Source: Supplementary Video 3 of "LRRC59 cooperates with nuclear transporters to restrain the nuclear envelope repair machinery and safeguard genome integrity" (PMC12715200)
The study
The authors use proximity proteomics and live imaging of cultured human cells to look for proteins involved when the nuclear envelope ruptures and is repaired, and test candidates by siRNA depletion.

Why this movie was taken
It compares interphase RPE1 cells given control siRNA (siCon, top row) or siRNA #1 against LRRC59, a transmembrane protein of the ER and inner nuclear membrane (siLRRC59 1, bottom row). Left column, green: LEMD2-APEX2-mCitrine, a tagged inner nuclear membrane protein. Middle column, red: mRuby3-NES, a mainly cytoplasmic marker whose entry into the nucleus is used to detect rupture. Right column: overlay. Spinning-disk confocal, 60x objective. The printed clock runs from -10 to 120 min, with rupture set at 0 min; the methods give 2 min between frames for rupture imaging. Scale bars 10 µm. The related quantification also depleted lamin B1 in both conditions; the labels and caption do not say whether that applies here.

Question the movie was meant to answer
Where is LEMD2 before and after a nuclear envelope rupture, how does its signal change over time, and does this differ between control and LRRC59-depleted cells?

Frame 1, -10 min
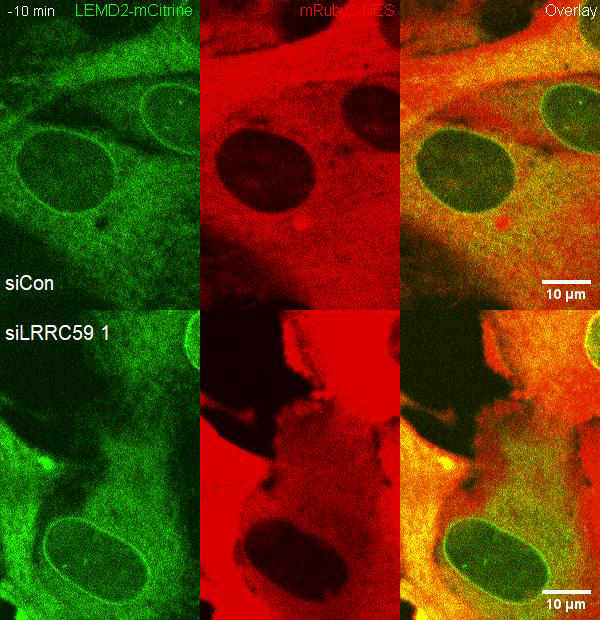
Each of these RPE1 cells keeps its nuclear contents apart from the cytoplasm with a double membrane, the nuclear envelope, which is continuous with the ER and backed by the lamina. LEMD2 is made in the ER and reaches the inner nuclear membrane, where it is retained by its nuclear partners. In other work, when an envelope tears, BAF binds the exposed DNA and recruits LEM-domain proteins such as LEMD2, which engages CHMP7 and ESCRT-III to help seal the hole. The experiment asks whether LEMD2's response to a tear depends on LRRC59.

Ten minutes before rupture, both central nuclei are sealed. mRuby3-NES fills the cytoplasm but is largely kept out of the nucleus, as expected if the barrier holds and its export signal returns any protein that leaks in. LEMD2 forms a thin, nearly continuous rim in both cells, with a diffuse cytoplasmic pool that is probably ER, and no strong focus marks a future rupture site. The few faint intranuclear dots could be membrane infoldings. The LRRC59-depleted cell still has a clear rim, so LEMD2 can reach the envelope after this knockdown, although the remaining LRRC59 level is unknown. Its mRuby3-NES is dimmer than its neighbours', probably from lower expression, so entry is best judged against its own cytoplasm.

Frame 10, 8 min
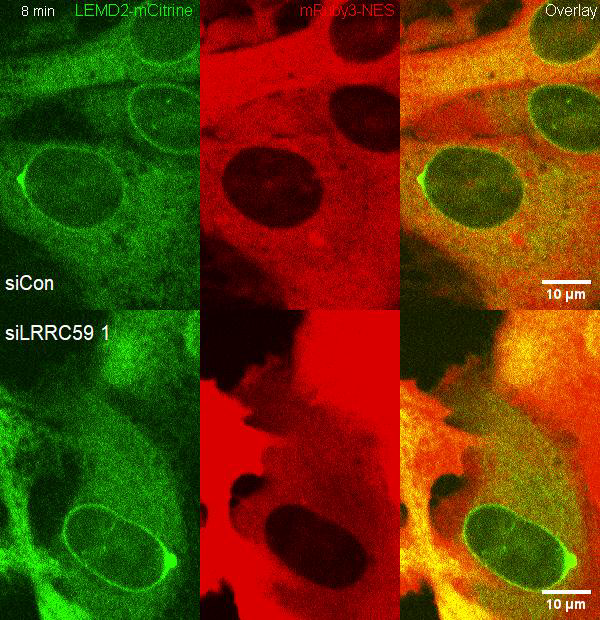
Both nuclei rupture at 0 min, and the mixing is visible: mRuby3-NES floods the nucleoplasm, rising from about a third of the cytoplasmic level to 0.56 of it in the control and 0.62 in the LRRC59-depleted cell. By 2 min most of it is gone again (0.40 and 0.44), and by 8 min both nuclei are close to their starting level. The hole must therefore be closed or plugged enough within minutes for nuclear export to win, although export could hide a small remaining leak.

LEMD2 is already at the break in the frame that first shows leakage: neither rim has a focus at -2 min, and each has a bright one at an end of the nucleus at 0 min. BAF on exposed chromatin probably captures LEMD2 from the connected envelope and ER within two minutes. In the depleted nucleus the focus forms where, at -2 min, a bud about 2 µm long had pushed out, excluding mRuby3-NES but without a detectable LEMD2 rim. This is probably a herniation that then burst.

The control focus starts as a small dot and becomes a tapered cap by 8 min. The depleted nucleus forms a larger knob that still protrudes, around a small mRuby3-NES-free nub. LRRC59 depletion did not block LEMD2 recruitment in this cell. Because influx and re-exclusion are similar in the two cells, a much larger or longer leak is not an obvious reason for the bigger focus.

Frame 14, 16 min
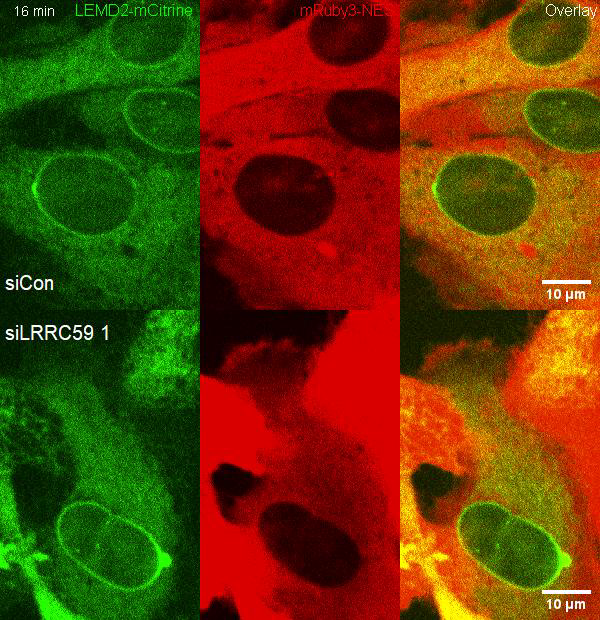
The two cells now diverge in how long LEMD2 stays at the break. The control nucleus is clearing its LEMD2: the tapered cap shrinks by almost half in area from 8 to 16 min, to a short thickening nearly flush with the rim, and that end of the nucleus rounds off. The rest of the rim stays as bright as before, so bleaching cannot explain the loss, though a small focus shift might contribute. LEMD2 is probably being released into the surrounding envelope as repair progresses; in other work, the ATPase VPS4 drives the exchange and disassembly of ESCRT-III filaments [PMC11123513].

The LRRC59-depleted nucleus keeps its bright, protruding knob at full size, and LEMD2 also builds up in the envelope on both sides of it, where the rim becomes about 20% brighter than the far rim. LEMD2 therefore seems to spread outward from the break while the knob is still loaded. Slower release or continued recruitment could explain this; a larger tear remains possible, but the similar mRuby3-NES influx gives it little support. A notch and LEMD2-positive line across this nucleus have become clearer, probably an envelope fold away from the break.

Both nuclei still exclude mRuby3-NES, so the persistent knob does not coincide with detectable leakage.

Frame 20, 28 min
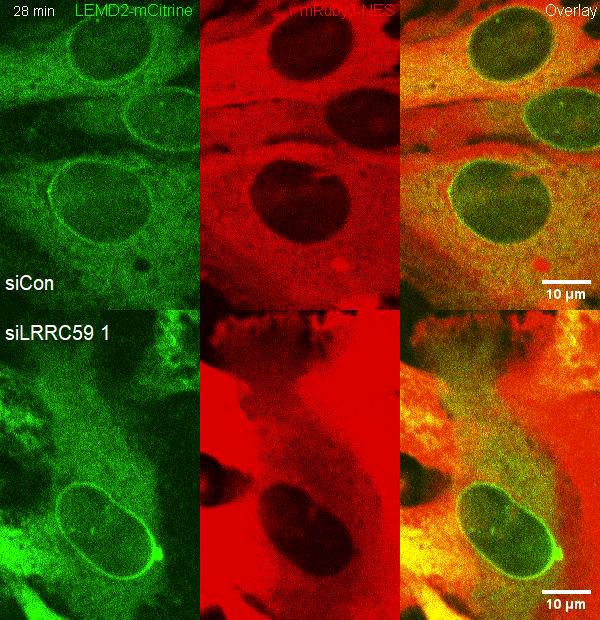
The control nucleus has nearly finished clearing LEMD2 from the break, while the LRRC59-depleted nucleus still holds it there. In the control cell, the thickening shrinks between 16 and 28 min to a small speck, still about 1.7 times as bright as the rim. The rim itself keeps its brightness, so bleaching does not explain the loss. This fits LEMD2 dispersing once its binding sites at the break are lost.

The LRRC59-depleted nucleus keeps a bright, protruding knob that becomes somewhat more compact, while the envelope on both sides of it stays enriched and settles at about a quarter brighter than the far rim. LEMD2 is therefore probably moving from the knob into the neighbouring envelope, or is still being recruited there, and it is not yet leaving that end of the nucleus. The line across this nucleus fades, supporting a shifting fold.

A small notch in the control nucleus, present on the side away from the break since before rupture, deepens into a tongue of mRuby3-NES. It is probably cytoplasm in an envelope groove rather than a new leak, because the rest of the nucleus stays dark. The depleted nucleus also still excludes the marker over the half nearest the break, with a faint patch near its notch.

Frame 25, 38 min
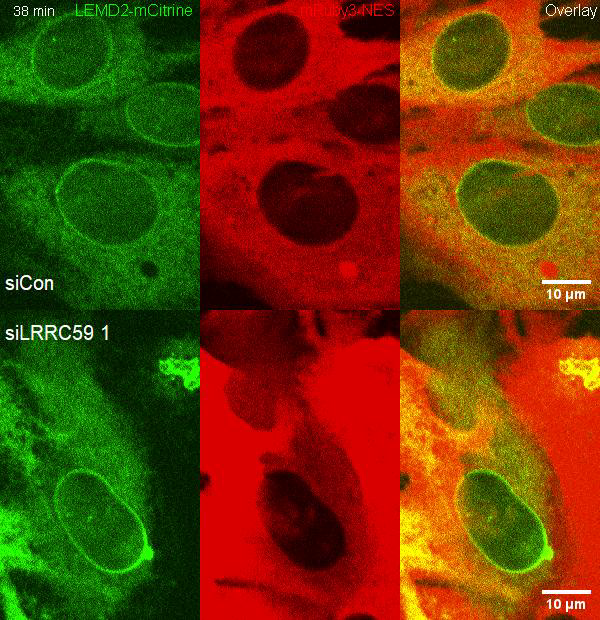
The control nucleus keeps only a trace of LEMD2 at the former break, while the LRRC59-depleted nucleus retains a large amount. In the control cell, a faint speck remains at about 1.5 times the brightness of the rim, only slightly above the brightest points of the rim before rupture. Most of its LEMD2 is probably back to ordinary exchange along the envelope. The depleted nucleus keeps a bright, tapered knob, and the rim on both sides of it stays about a quarter brighter than the far rim. This changes little over these ten minutes, as expected if LEMD2 stays bound or is replaced as fast as it leaves; a lasting herniation could also hold it there.

The control nucleus keeps its tongue of mRuby3-NES, which does not spread through the nucleoplasm, strengthening the case for an envelope groove over a leak. The depleted nucleus also stays dark. Strongly expressing neighbours increasingly overlap this cell, so its faint intranuclear mRuby3-NES patches may be out-of-focus light and are weak evidence for leakage.

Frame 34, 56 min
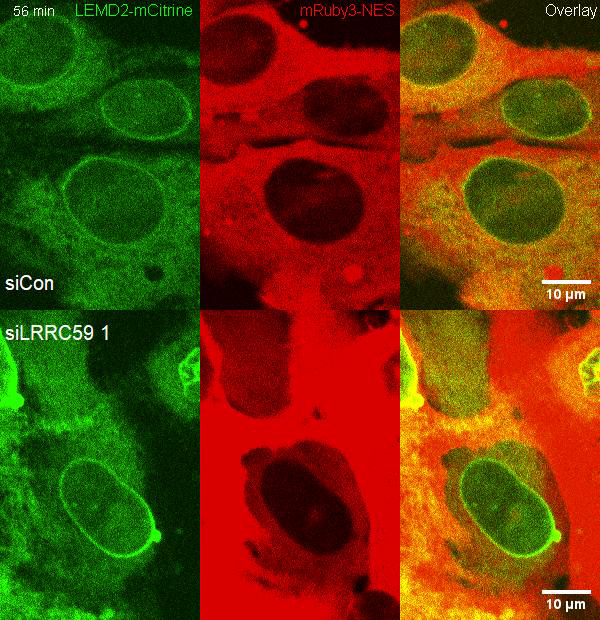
The LRRC59-depleted nucleus is slowly losing LEMD2 from the break but still holds a distinct focus almost an hour after rupture, whereas the control's last trace fades. The depleted cell's knob becomes a more rounded bud and loses only about a seventh of its area since 38 min, while the rim beside it is still about a third brighter than the far rim. LEMD2 release is therefore delayed here rather than abolished. LEMD2 probably now leaves slightly faster than it is replaced, or a small herniation is being drawn back. The control's faint speck persists until about 48 min and is hard to tell from ordinary rim unevenness by 56 min.

As overlapping, strongly expressing neighbours shift, this cell's own dim mRuby3-NES cytoplasm becomes visible around more of its nucleus. The nucleus is clearly darker than that cytoplasm, which is better evidence for a working barrier than earlier comparisons. One faint intranuclear patch remains, perhaps an infolding.

In the control nucleus, the mRuby3-NES tongue recedes to a small patch just inside the rim without filling the nucleoplasm, as expected if a cytoplasm-filled groove is flattening or leaving the focal plane.

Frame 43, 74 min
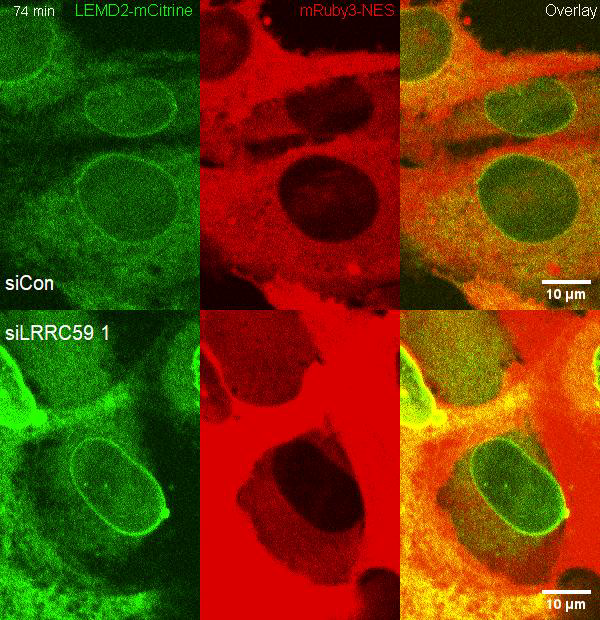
The LRRC59-depleted nucleus now loses LEMD2 faster but still holds a bud at the break 74 min after rupture. The bud shrinks by about a quarter in area, while the envelope beside it stays about a quarter brighter than the far rim. LEMD2 or membrane is therefore probably leaving the bud first, with the wider patch of envelope still holding extra protein. The bud stays at the same nuclear end as the cell shifts, which fits a site fixed in the envelope rather than a passing vesicle.

This nucleus stays much darker than its own mRuby3-NES cytoplasm, and its faint intranuclear patch disappears, so no renewed leak explains the retained LEMD2. A strongly expressing neighbour also keeps a bright LEMD2 knob at one nuclear end, possibly another rupture site, though its cause is unknown.

The control's last trace of LEMD2 at the old break merges with the rim by about 60 min. Its mRuby3-NES patch fades away without filling the nucleus, further supporting a transient groove.

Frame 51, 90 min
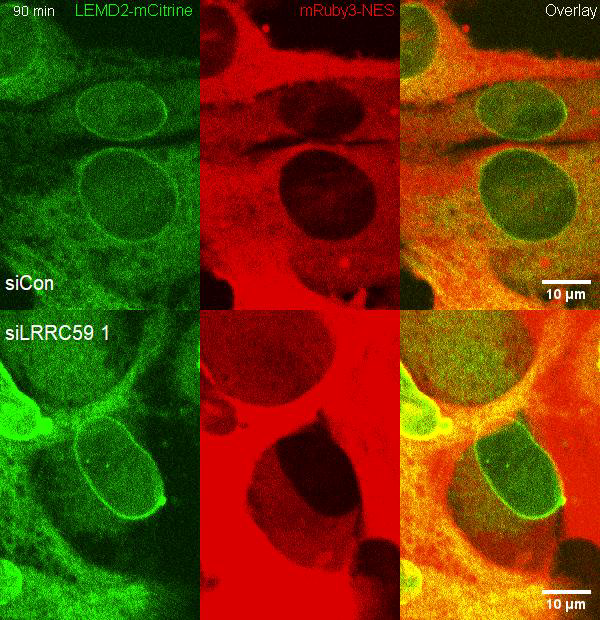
The LRRC59-depleted nucleus keeps a LEMD2 focus at the break 90 min after rupture, and its slow clearance continues. The rounded bud shrinks to a small point that protrudes less. On one side of it the rim falls back to ordinary brightness, while on the other side the rim running around that end of the nucleus stays bright. LEMD2 or membrane is therefore probably leaving the bud gradually and draining from the adjoining envelope unevenly, though nuclear tilt could exaggerate this asymmetry.

Bright mRuby3-NES now covers the end of this nucleus away from the break. Its edge cuts across the LEMD2 rim where strongly expressing neighbours lie, so one of these cells is probably spreading over or under the nucleus. The rest of the nucleoplasm stays much darker than the cell's own cytoplasm, which argues against a second rupture.

The control nucleus keeps an even LEMD2 rim and excludes mRuby3-NES, so its recovery appears stable. The neighbour's LEMD2 knob also persists, its cause still unknown.

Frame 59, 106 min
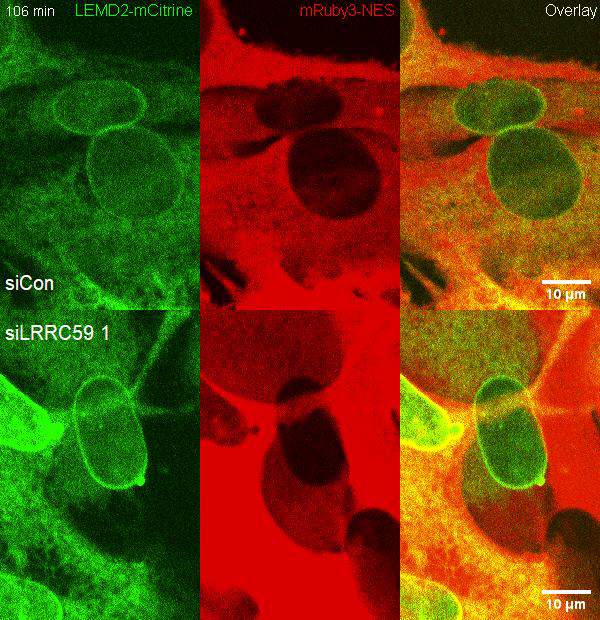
The LRRC59-depleted nucleus still holds LEMD2 at the break 106 min after rupture, and its clearance has nearly stalled. Around 96 min the focus lies almost flush with the rim, then stands out again as a small, round bead at the same nuclear end, with no net loss since 90 min. Nuclear tilt or focus could make it look flush for a while. A stable core of binding sites or a small herniation that has not been drawn back could hold this LEMD2.

The nucleus slides lengthwise until its far end emerges beyond the bright mRuby3-NES, which becomes a band across it. That end enters a large lobe of dim mRuby3-NES that matches the cytoplasm around the rest of the nucleus and has no LEMD2 rim of its own. The lobe is therefore probably the same cell's own cytoplasm, which was continuous with the perinuclear part before the bright neighbours spread between them. The nucleus is much darker than the lobe it enters, so its barrier still works, and the band is probably overlying neighbour cytoplasm rather than a second rupture.

The control nucleus stays sealed to mRuby3-NES and forms no new focus. It now presses against an adjacent nucleus, and the brighter LEMD2 line between them is probably two rims adding together rather than recruitment.

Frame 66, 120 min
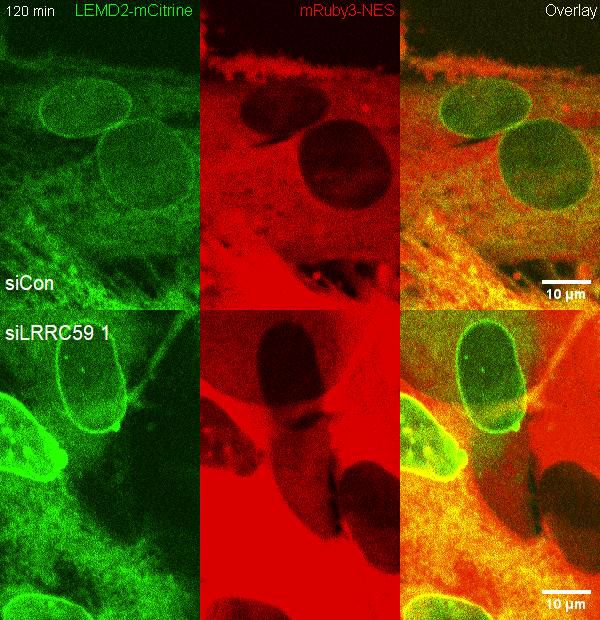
The LRRC59-depleted nucleus still holds LEMD2 at the old break when the movie ends, two hours after rupture, whereas the control lost most of its focus within about 30 min and the last trace within an hour. The nucleus glides roughly 12 µm lengthwise in 14 min into the forward lobe of its own cytoplasm, while the cytoplasm behind it narrows to a tail; the cell is probably migrating and drawing its nucleus along with the cytoskeleton. The bead travels with the trailing end and shows no clear further shrinkage, so the remaining LEMD2 is anchored in the envelope and at most leaving slowly.

The mRuby3-NES band stays nearly still while the nucleus slides past it, and the newly uncovered nucleoplasm is dark. This all but settles the band as neighbouring cytoplasm, so prolonged LEMD2 retention is not accompanied by a detectable leak.

The control nucleus remains sealed and focus-free; its LEMD2 rim is only about a tenth dimmer than at the start, probably from bleaching or focus.

In this pair, LRRC59 depletion accompanies larger, wider and longer LEMD2 accumulation rather than failed recruitment. Whether LRRC59 limits recruitment or promotes release cannot be decided from one cell each; the similar mRuby3-NES influx makes a much larger tear less likely as the whole explanation.

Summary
RPE1 cells separate nucleoplasm from cytoplasm with the nuclear envelope, where LEMD2 sits on the inner membrane. In other work, chromatin exposed by a tear binds BAF, which recruits LEMD2, and LEMD2 engages CHMP7 and ESCRT-III for sealing [PMC11123513].

Before rupture both nuclei have thin LEMD2 rims and exclude mRuby3-NES. At 0 min both rupture: nuclear mRuby3-NES jumps from about a third to 0.56 (control) and 0.62 (depleted) of the cytoplasmic level, then is largely expelled by 2 min and close to its starting level by 8 min. LEMD2 is already focused at one nuclear end at 0 min, a small dot in the control and a larger knob after LRRC59 depletion, where a small bud had pushed out at -2 min. The control cap is largest around 8 min, halves by about 16 min, is a small speck at 28 min, and is lost in the rim between about 48 and 60 min. The depleted nucleus keeps a full-size knob to about 16 min while LEMD2 spreads into the rim on both sides, which stays about a quarter brighter than the far rim until about 76 min. The knob then shrinks slowly, most between 56 and 90 min, to a bead that persists to 120 min. LEMD2 is probably released as repair progresses, and this release is delayed in the depleted cell.

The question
The movie answers this for these two cells. LEMD2 forms an even rim before rupture (-10 to -2 min) and a focus at the break at 0 min, within one two-minute interval, in both. The control focus is mostly gone by 28 min and its last trace by about 60 min. The depleted cell's focus is larger, spreads along the rim and persists (16, 56, 90 and 120 min). LRRC59 depletion therefore did not prevent recruitment here, and accompanied larger, wider and longer accumulation. The two nuclei leak and re-exclude mRuby3-NES with similar size and timing, so the difference in LEMD2 is not matched by an obvious difference in barrier recovery.

One cell per condition cannot show that this difference is general or caused by LRRC59, although a second pair in another movie of the study, without export inhibitor, also keeps a brighter focus and brighter rim after depletion; its control focus fades but leaves a faint mark. LEMD2 expression, remaining LRRC59 and possible lamin B1 depletion are unknown. The knob's core is saturated on the display, so its brightness is a lower limit.

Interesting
First, the depleted nucleus expels mRuby3-NES within minutes but retains LEMD2 for two hours, so barrier recovery and LEMD2 removal may be separate steps. In mitotic cells, losing CHMP7 leaves persistent LEM2 clusters [PMC8324300], so impaired ESCRT-III remodelling is one possible cause. Confidence is moderate, because export could mask a small leak. Imaging an inert marker without an export signal alongside BAF, CHMP7 and DNA would test this; FRAP of the bead would separate stable binding from continued exchange.

Second, a bud about 2 µm long that excludes mRuby3-NES and lacks visible LEMD2 appears at the future break of the depleted nucleus at -2 min. It is probably a herniation through a weak lamina patch that burst. It is clear in one frame only; a DNA and lamin label at faster intervals would test it.

Third, the residual bead travels with the trailing end as the depleted nucleus glides about 12 µm between 106 and 120 min into another lobe of its own cytoplasm. The bead is probably anchored to the envelope, perhaps over a remaining herniation or membrane scar. Correlative electron microscopy could identify it, and microtubule or actomyosin inhibitors could test what moves the nucleus.

Fourth, the control nucleus has a small notch away from the break before rupture, which deepens into a tongue of mRuby3-NES from about 16 min and fades by 74 min. It is probably an envelope groove; three-dimensional imaging of membrane, lamins and actin would test it.

